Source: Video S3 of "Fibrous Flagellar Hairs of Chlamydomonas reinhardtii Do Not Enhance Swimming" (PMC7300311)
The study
The authors ask what mastigonemes, nanometre-thick hairs on the flagella of this swimming green alga, do hydrodynamically. They compare wild type (cc125), a cell-wall-deficient strain (cw15) and a cw15-derived mutant without mastigonemes (mstg), using free-swimming tracks, flagellar shapes, flow measured with an optically trapped bead, and simulations.

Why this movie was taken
It pairs a flow-measurement experiment with its simulation. First part: light microscopy of one cell held by a glass micropipette (top), its two flagella pointing down, with a trapped polystyrene bead (2 or 5 µm diameter) to the side. Second part, labelled as simulation: computed flow around the cell body, micropipette and flagella, drawn as outlines, with flagella modelled as smooth, using shapes tracked from video. Arrows and background colour presumably show flow direction and speed; no colour key is given. Strain is not stated. One beat cycle, slowed 120 times; such recordings were made at about 700 frames per second. No scale bar or clock is visible in the frames seen.

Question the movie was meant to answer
How do the flagella move during one beat, and what flow does the model predict around the cell?

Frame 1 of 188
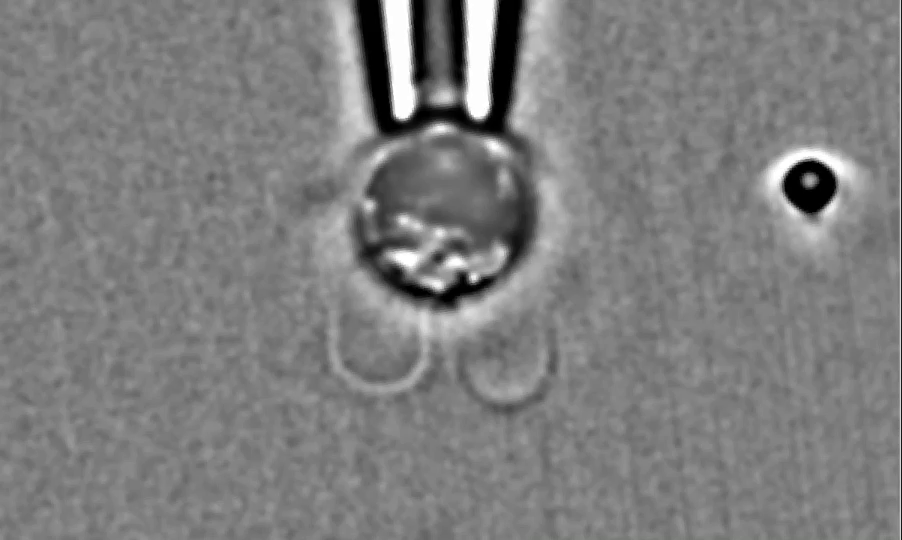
A single Chlamydomonas cell is held by its rear on a micropipette, so its two flagella pump fluid past a fixed body instead of propelling it. The flagella arise at the anterior pole, which faces away from the pipette. Inside each, dynein motors slide microtubule doublets against one another, and the axoneme turns that sliding into travelling bends. At this scale viscosity dominates, so net thrust needs an asymmetric cycle: an extended power stroke sweeping back along the body, then a folded recovery stroke with less drag. The trapped bead, roughly two cell diameters to the side, serves as a local flow probe. The wider question is whether mastigonemes, far too thin to resolve here, add to that drag; the model omits them.

Both flagella are now folded into U shapes. Each runs forward from the cell, turns outward in a smooth bend, and points its distal part back toward the flank. This is the typical recovery-stroke shape, probably with the bend on its way to the tip, though one frame cannot show direction. The near mirror symmetry fits synchronous breaststroke beating. Within the body, refractile granules crowd the anterior half, while the smoother rear is probably largely the cup-shaped chloroplast.

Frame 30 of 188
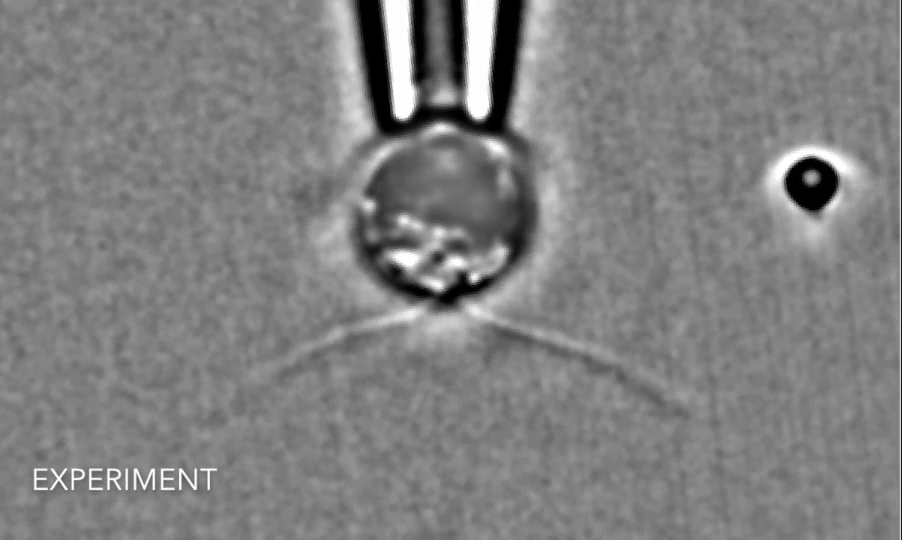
Both flagella have finished recovery and begun the power stroke. The bends did travel outward: the U-shaped curves moved away from the cell as the proximal segments lengthened and straightened, until only short hooks remained near the tips. This confirms the earlier reading of bend direction. Before those hooks disappeared, the bases were already swinging apart, so the new stroke starts proximally while the old bend is still leaving distally.

The flagella now extend sideways and slightly forward, having rotated markedly toward the cell's rear in the last step, probably only a millisecond or two. Dynein activity has presumably switched to the opposite side of each axoneme. Moving broadside, the long shafts meet more viscous drag than the folded ones did and drive fluid rearward. The bead reports this: it has shifted by about 1.3% of a cell diameter rearward and 1% outward, with most of the rearward shift in the last step, while the cell and pipette stay still. Fluid two diameters away therefore responds within a step, as expected without inertia. One flagellum's outer part trails its base, as drag on a flexible shaft would cause, though the other is nearly straight.

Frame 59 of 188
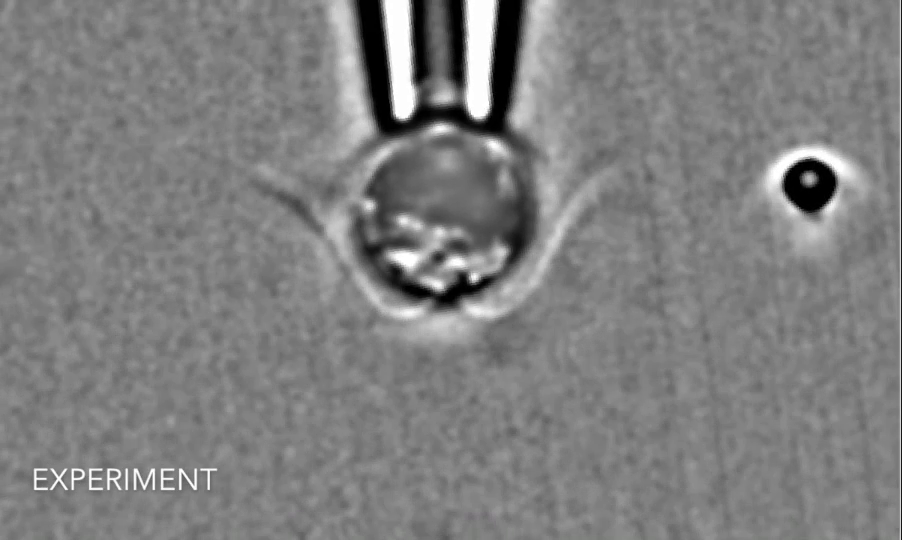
The flagella have driven through most of the power stroke, sweeping from slightly ahead of the cell, through straight out sideways, to back along its flanks in about 4 ms at the stated frame rate. The two stay nearly mirror-symmetric, so they remain synchronised. Early on, each moved broadside as a long, almost straight lever, probably the most effective rearward push. Now the shafts lie obliquely beside the body, so continued sweeping would press fluid increasingly inward and yield less rearward thrust.

The bead supports both points. It stayed fully displaced rearward while the shafts passed through the broadside position, then returned almost to its beat-average height and moved about 1% of a cell diameter toward the cell as the shafts closed on the flanks. The trap's stiffness is not given, so this shows the flow's direction and timing but not its speed.

The rotation is led from near the bases: dynein-driven sliding has probably concentrated into the tight proximal bend now curving around the anterior end. Both distal parts lag and flare outward, strengthening the idea that viscous drag bends a flexible axoneme, although active bending could contribute. If the cycle continues normally, this proximal bend should travel outward and begin recovery.

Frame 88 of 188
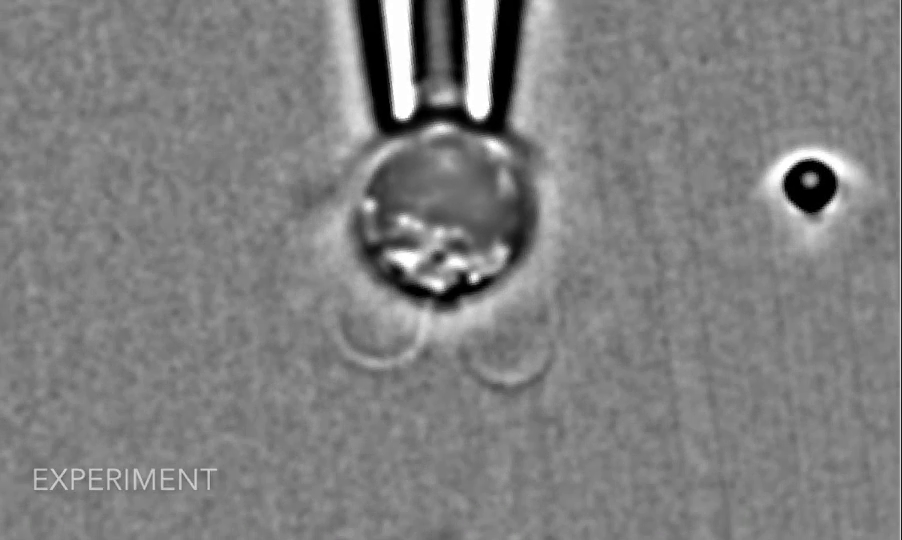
The flagella have ended the power stroke and entered recovery over roughly 4 ms. Their distal parts first swung in until they lay nearly parallel to the cell's flanks. The tight bends at the anterior end then opened into rounded loops and moved forward, while the basal segments turned from hugging the cell to pointing ahead. This supports the earlier prediction that the proximal bend starts recovery: dynein activity has probably switched sides near the base, and the bend is travelling outward.

Each distal part now seems to be drawn forward mostly along its own length, close to the body. Lengthwise motion meets roughly half the drag per unit length of broadside motion [PMC8323821], so recovery should undo only part of the rearward pumping. The outer segments fade beside the cell, so their tips cannot be traced reliably.

The bead-side loop reaches farther forward, perhaps a slight phase lead or a difference in shape, but the pair remains broadly synchronised. The bead first moved forward by about 0.4% of a cell diameter, to the forward side of its average position, and then partly returned while drifting back outward. That reversal fits fluid being dragged forward by the recovery stroke.

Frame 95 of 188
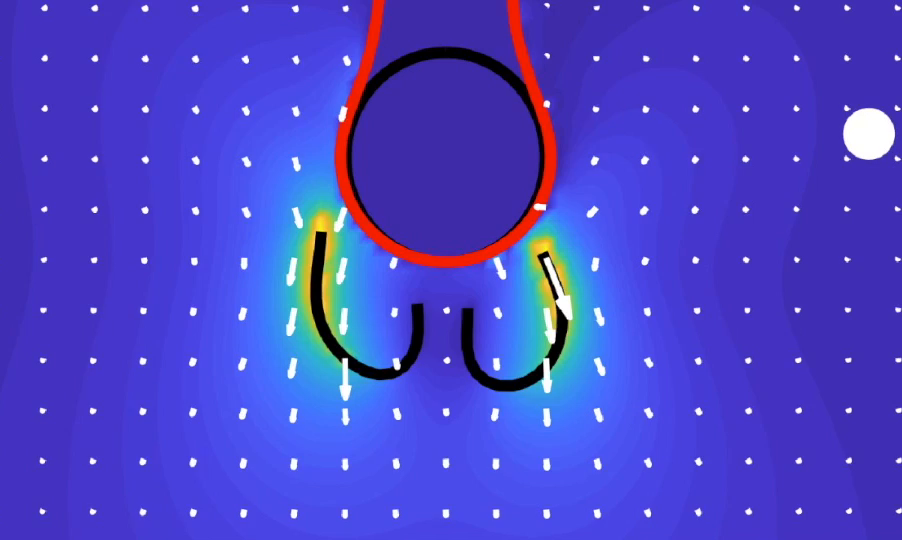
The living cell shows no new movement here: its flagella stay in the same recovery loops until the sequence restarts as a simulation. The modelled flagella begin in a U-shaped recovery posture that closely matches this cell's opening one, so the model is probably driven by this same beat and its predictions can be set against this bead.

In the model, the distal segments are moving fastest and drag fluid forward, against the rearward pumping of the power stroke. The predicted arrows run nearly parallel to these segments, supporting the earlier idea that the flagella are drawn forward lengthwise. The highest apparent speeds hug the distal segments and tips, while fluid between the basal segments barely moves, as expected if the bases have almost finished swinging forward.

The predicted flow fades within about a cell diameter and is very weak at the bead, probably because lengthwise drag is low and the held body and pipette resist flow. This is a smooth-flagellum prediction; alone, it cannot show what mastigonemes contribute.

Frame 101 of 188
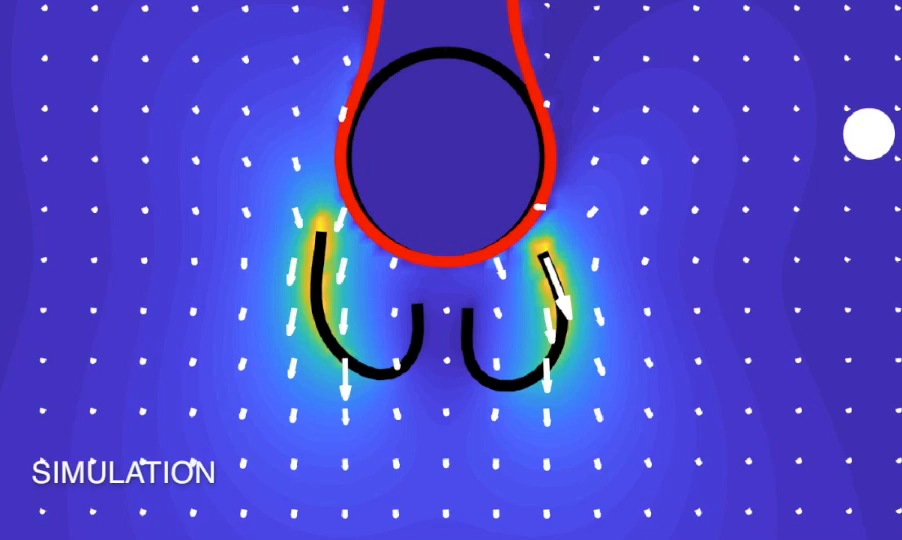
The modelled flagella have not moved: both keep the same U-shaped recovery posture, and the predicted flow around them is unchanged, so this interval holds a single instant of the beat and adds no new step in the cycle. The fast fluid beside the motionless outlines therefore does not mean that a stationary flagellum pumps. At this scale inertia is negligible, and flow near the cell is set almost entirely by how fast each part of the flagellum is moving at that instant. The arrows probably record the velocities taken from the tracked shapes, with the distal segments being pulled forward. If the real flagella stopped in this shape, the nearby fluid would stop almost at once. Whether the model reverses this forward flow during the power stroke can only be judged once the outlines advance.

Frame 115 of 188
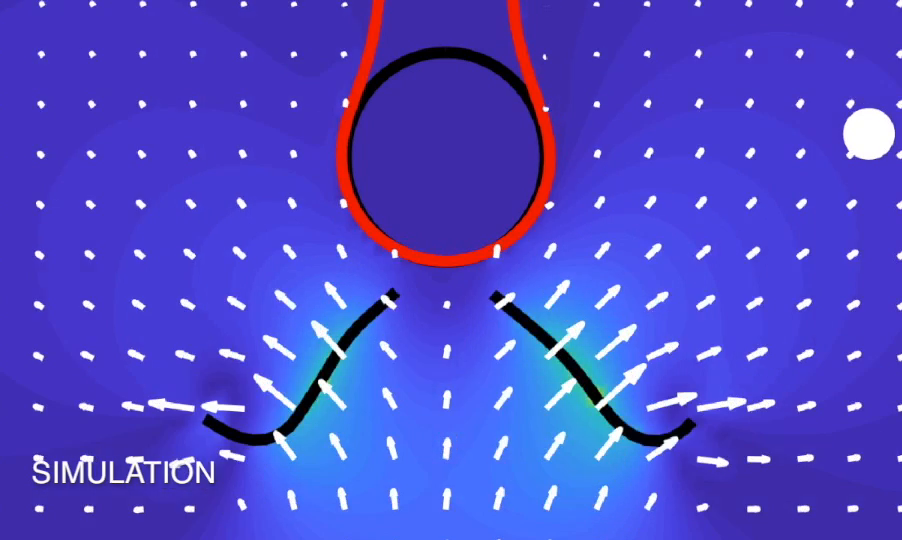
The modelled flagella finish recovery and enter the power stroke, and the predicted flow reverses, answering the question left open earlier. In the first of two steps, probably about 3 ms in all, the bend moves outward and the distal part shortens to a hook. The fastest fluid stays at this hook, heading forward and outward, while the lengthening basal segments already push fluid weakly sideways. Two opposing parts of each beat therefore coexist on one flagellum, probably because dynein activity has switched near the base while the old bend is still leaving distally.

In the second step the shafts swing apart broadside and drive fluid outward and rearward, and fluid ahead of the cell is drawn toward it. Fluid near the tips moves mainly sideways, with slow patches around the remaining hooks. Peak speed appears lower than in recovery, yet the moving region is wider, as expected when a long shaft moves across its length and drags more fluid. Flow at the bead remains weak.

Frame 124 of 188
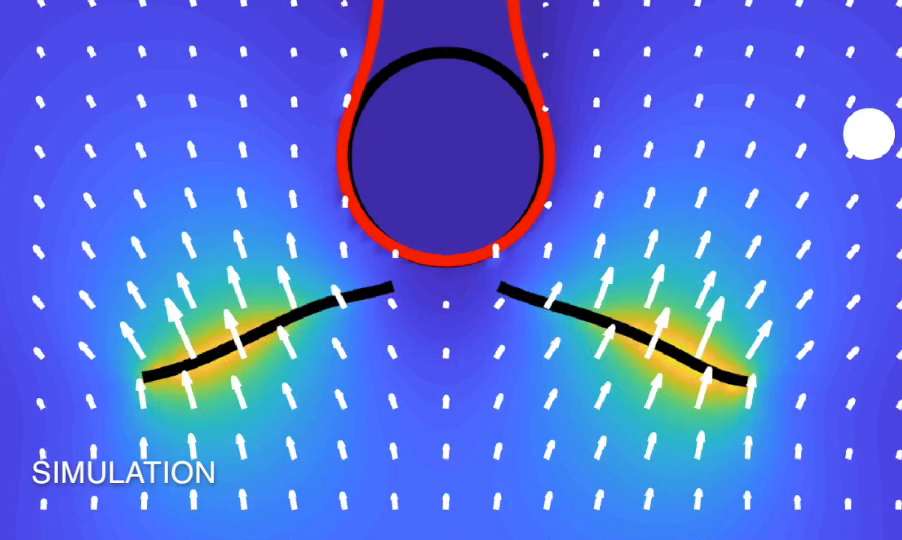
The modelled flagella enter the strong part of the power stroke. In one step, probably about 1.4 ms, each shaft rotates roughly 30° toward the cell's rear while its distal hook nearly straightens out. The old bend no longer works against the stroke: the sideways flow and slow patches at the tips are gone, and almost the whole flagellum now drives fluid rearward and slightly outward.

Predicted speed rises from the nearly still base to a maximum along the distal half, as expected for a lever pivoting at its base and moving broadside. The colour map shows this speeding up better than the arrows, which seem to be rescaled at each step. Weaker rearward flow now extends beside the body to the bead, while the held cell and pipette keep nearby fluid slow. The proximal part has rotated farther than the middle, so the stroke is still led from the base.

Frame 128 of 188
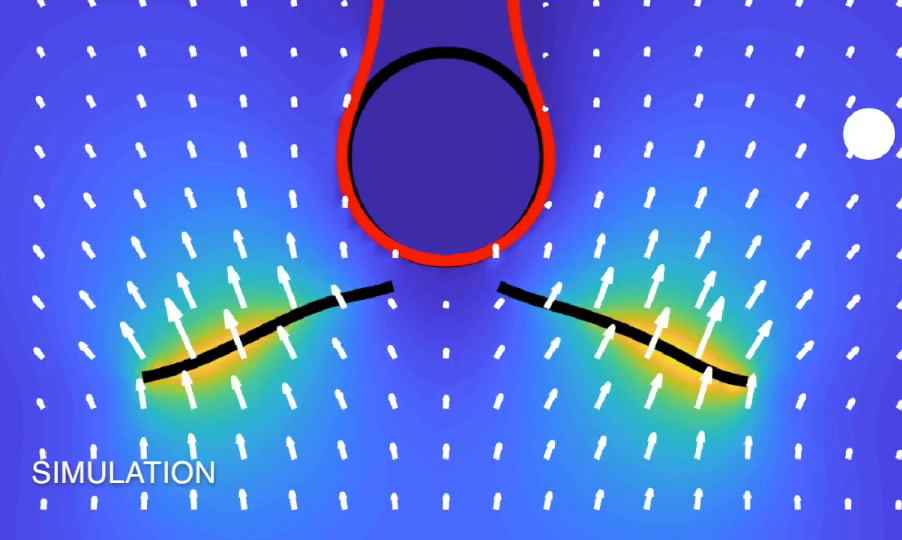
The modelled flagella do not move: both keep the same mid-power-stroke shape and the predicted flow is unchanged, so this interval holds one tracked instant and adds no new step in the beat.

The held instant does show that the two flagella are not quite identical. The fastest fluid lies along the middle and outer shaft of each, but on the bead side it is slightly faster and reaches closer to the tip. That flagellum may be marginally ahead in its stroke, or the difference may come from how its shape was tracked. Either way, both drive fluid rearward together, as expected for a synchronous breaststroke. Between the flagellar bases the fluid stays nearly still, because the shafts hardly move near their pivots and the held cell surface slows the fluid beside it.

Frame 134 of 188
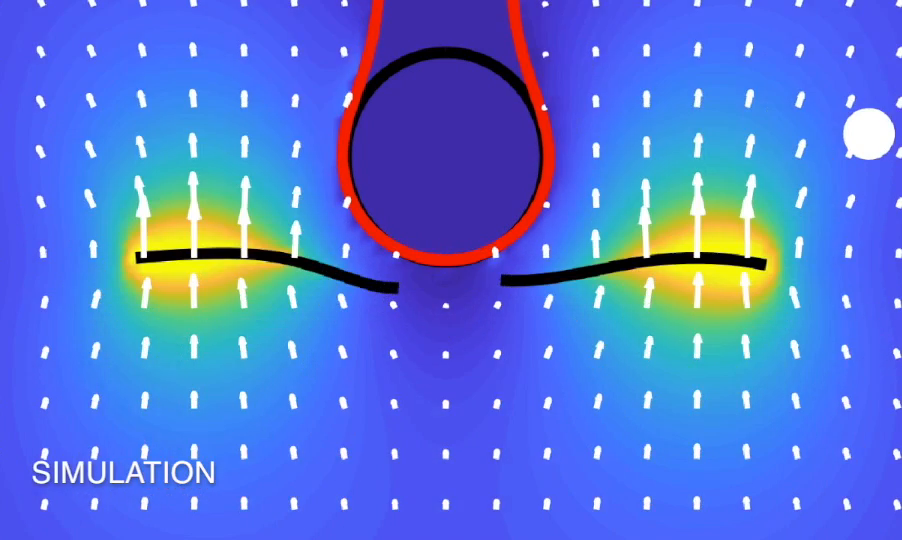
The modelled flagella reach the most broadside part of the power stroke, pumping fluid almost straight rearward at the highest predicted speed so far. In one step, probably about 1.4 ms, the shafts swing from obliquely forward to nearly perpendicular to the cell axis. Fluid that was pushed rearward and outward now loses most of its sideways motion, so more of the stroke should count as thrust.

The distal half sweeps farthest, more than half a cell diameter at the tips, and the fastest fluid concentrates there. The basal segments barely shift, and fluid just ahead of the cell slows. The last of the recovery hook has gone: the outer shaft now curves slightly forward, lagging as drag on a flexible axoneme would cause. Near the base, a bend toward the rear is forming, probably the early stage of the tight proximal bend seen in the living cell.

The bead-side flagellum is not farther along here, so its suggested lead is not supported. Rearward flow at the bead grows to its strongest so far, roughly a quarter of the peak speed if the colour scale is linear, in the same broadside phase that held the living bead near its rearmost position.

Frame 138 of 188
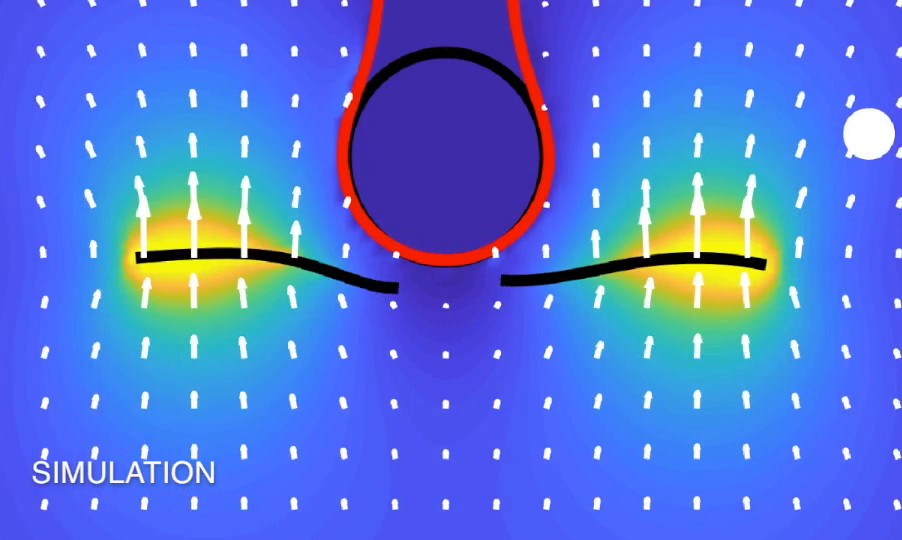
The modelled flagella do not move: both keep the same broadside power-stroke shape and the predicted flow is unchanged, so this interval holds one tracked instant and adds no new step in the beat.

The held instant does show how each flagellum moves fluid beyond its own reach. Fluid ahead of each shaft converges toward it, and fluid behind spreads apart as it travels rearward. That is the pattern expected when a localised force pushes on a viscous fluid, so each distal half acts roughly like a single rearward-directed force. Near the bead, the spreading makes the rearward flow lean outward by about 20°, so the trapped bead would feel a slight sideways component as well as the rearward push. Between the flagellar bases fluid barely moves, probably because the held body and pipette resist flow there and the shafts push hardest far to either side. That stagnant region is local: a cell diameter ahead on the midline, fluid still moves rearward at about a seventh of the peak speed.

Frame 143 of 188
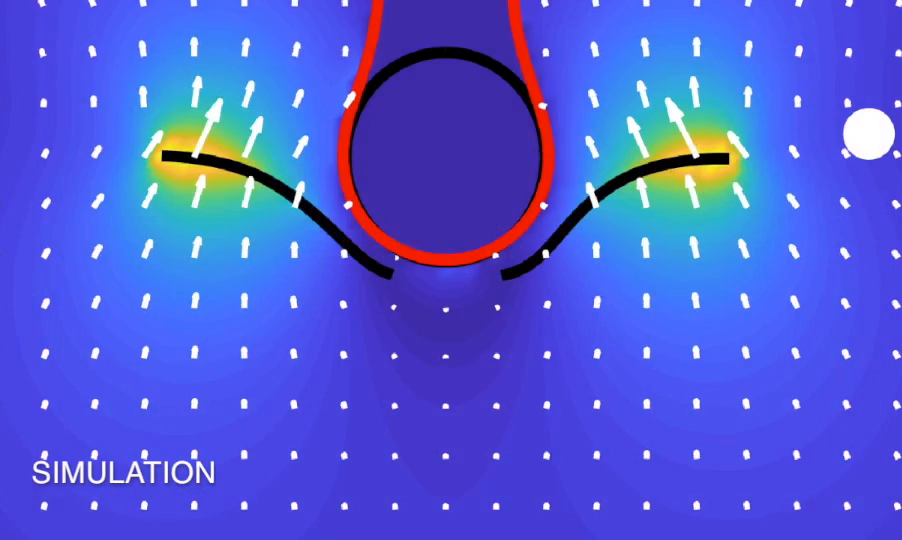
The modelled flagella pass into the late power stroke, and their pumping begins to turn inward and weaken. In one step, probably about 1.4 ms, the tips sweep roughly half a cell diameter rearward and somewhat toward the body. The fastest fluid now heads obliquely toward the cell's flanks, supporting the earlier inference from the living cell that this phase yields less rearward thrust. The inward flows from the two sides partly oppose each other and meet the nearly still fluid beside the held body.

Peak speed falls, and the fastest region shrinks to the outermost shaft. The proximal half now slants close around the anterior end, while the distal part still points outward, lagging as before. The bend toward the rear near the base has sharpened, strengthening the idea that it becomes the bend that starts recovery. Near the bead, the rearward flow drops by about two fifths and now tilts roughly 30° inward. The push on a probe there therefore swings from outward to inward within the power stroke, as the living bead's return toward the cell had indicated.

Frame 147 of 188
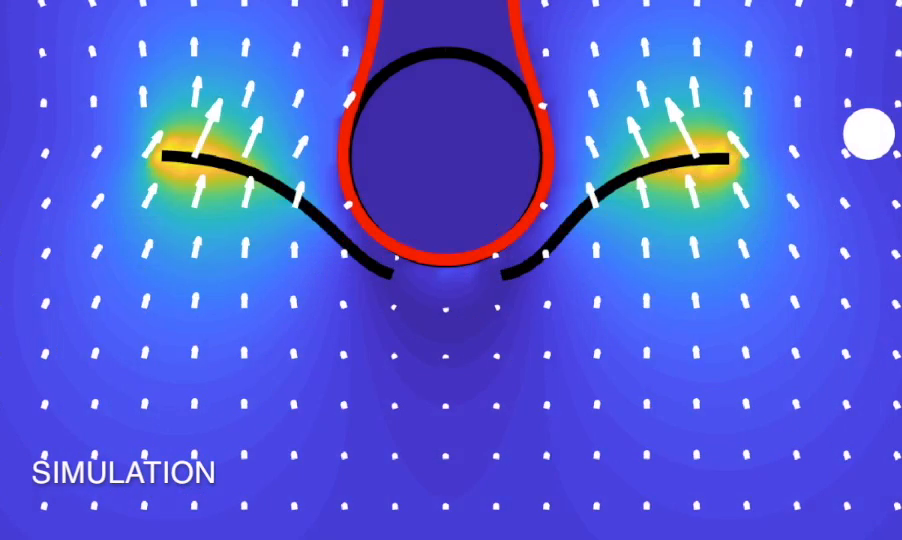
The modelled flagella do not move: both keep the same late-power-stroke shape and the predicted flow is unchanged, so this interval holds one tracked instant and adds no new step in the beat.

The held shape does show that each axoneme carries two opposite curvatures at once. Near the base it bends toward the cell's rear, and farther out it curves back the other way, giving a shallow S. Doublet sliding must therefore differ between the two regions. Probably dynein drives the proximal bend, while the outer curve comes largely from viscous drag on the fastest-moving part; shape alone cannot separate drag from active bending. The predicted flow fits this division: fluid is fastest along the outer shaft and slow beside the basal third, which mostly sets the angle of the lever and pushes little fluid itself.

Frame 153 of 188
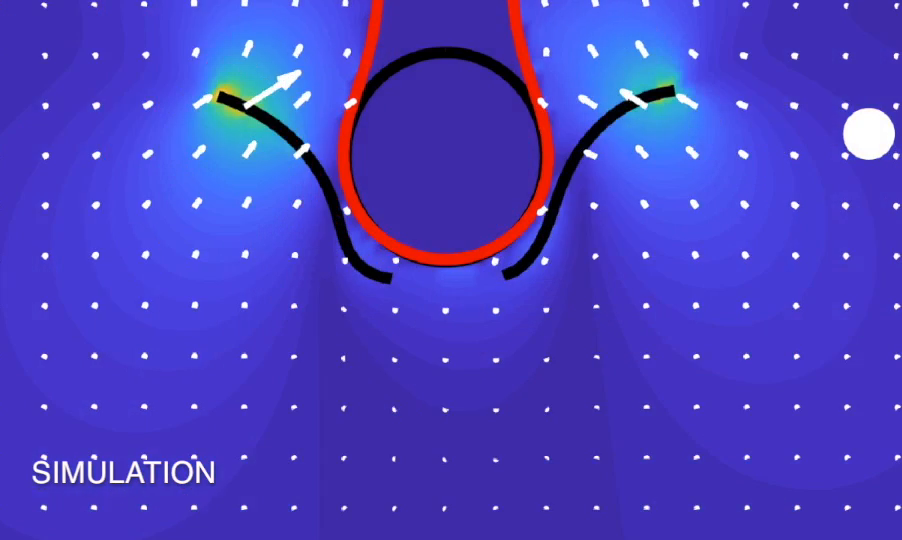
The modelled flagella reach the end of the power stroke, and their pumping weakens and turns largely toward the cell. In one step, probably about 1.4 ms, the tips sweep a little under half a cell diameter rearward and inward, and the shafts close in along the flanks. Peak speed drops sharply and the fastest fluid shrinks to the tips. Rearward thrust is nearly spent, and flow at the bead becomes very weak.

Along each middle shaft, a slow band now separates rearward flow outside from faint flow ahead of the cell that seems to point forward. The proximal shafts are probably squeezing fluid out of the narrowing gap beside the body, an early sign of reversal before the tips finish their stroke.

The proximal bend tightens around the anterior end, more on the flagellum away from the bead, whose tip also still moves faster. The bead-side flagellum may be slowing slightly earlier, but shape-tracking differences could also explain this.

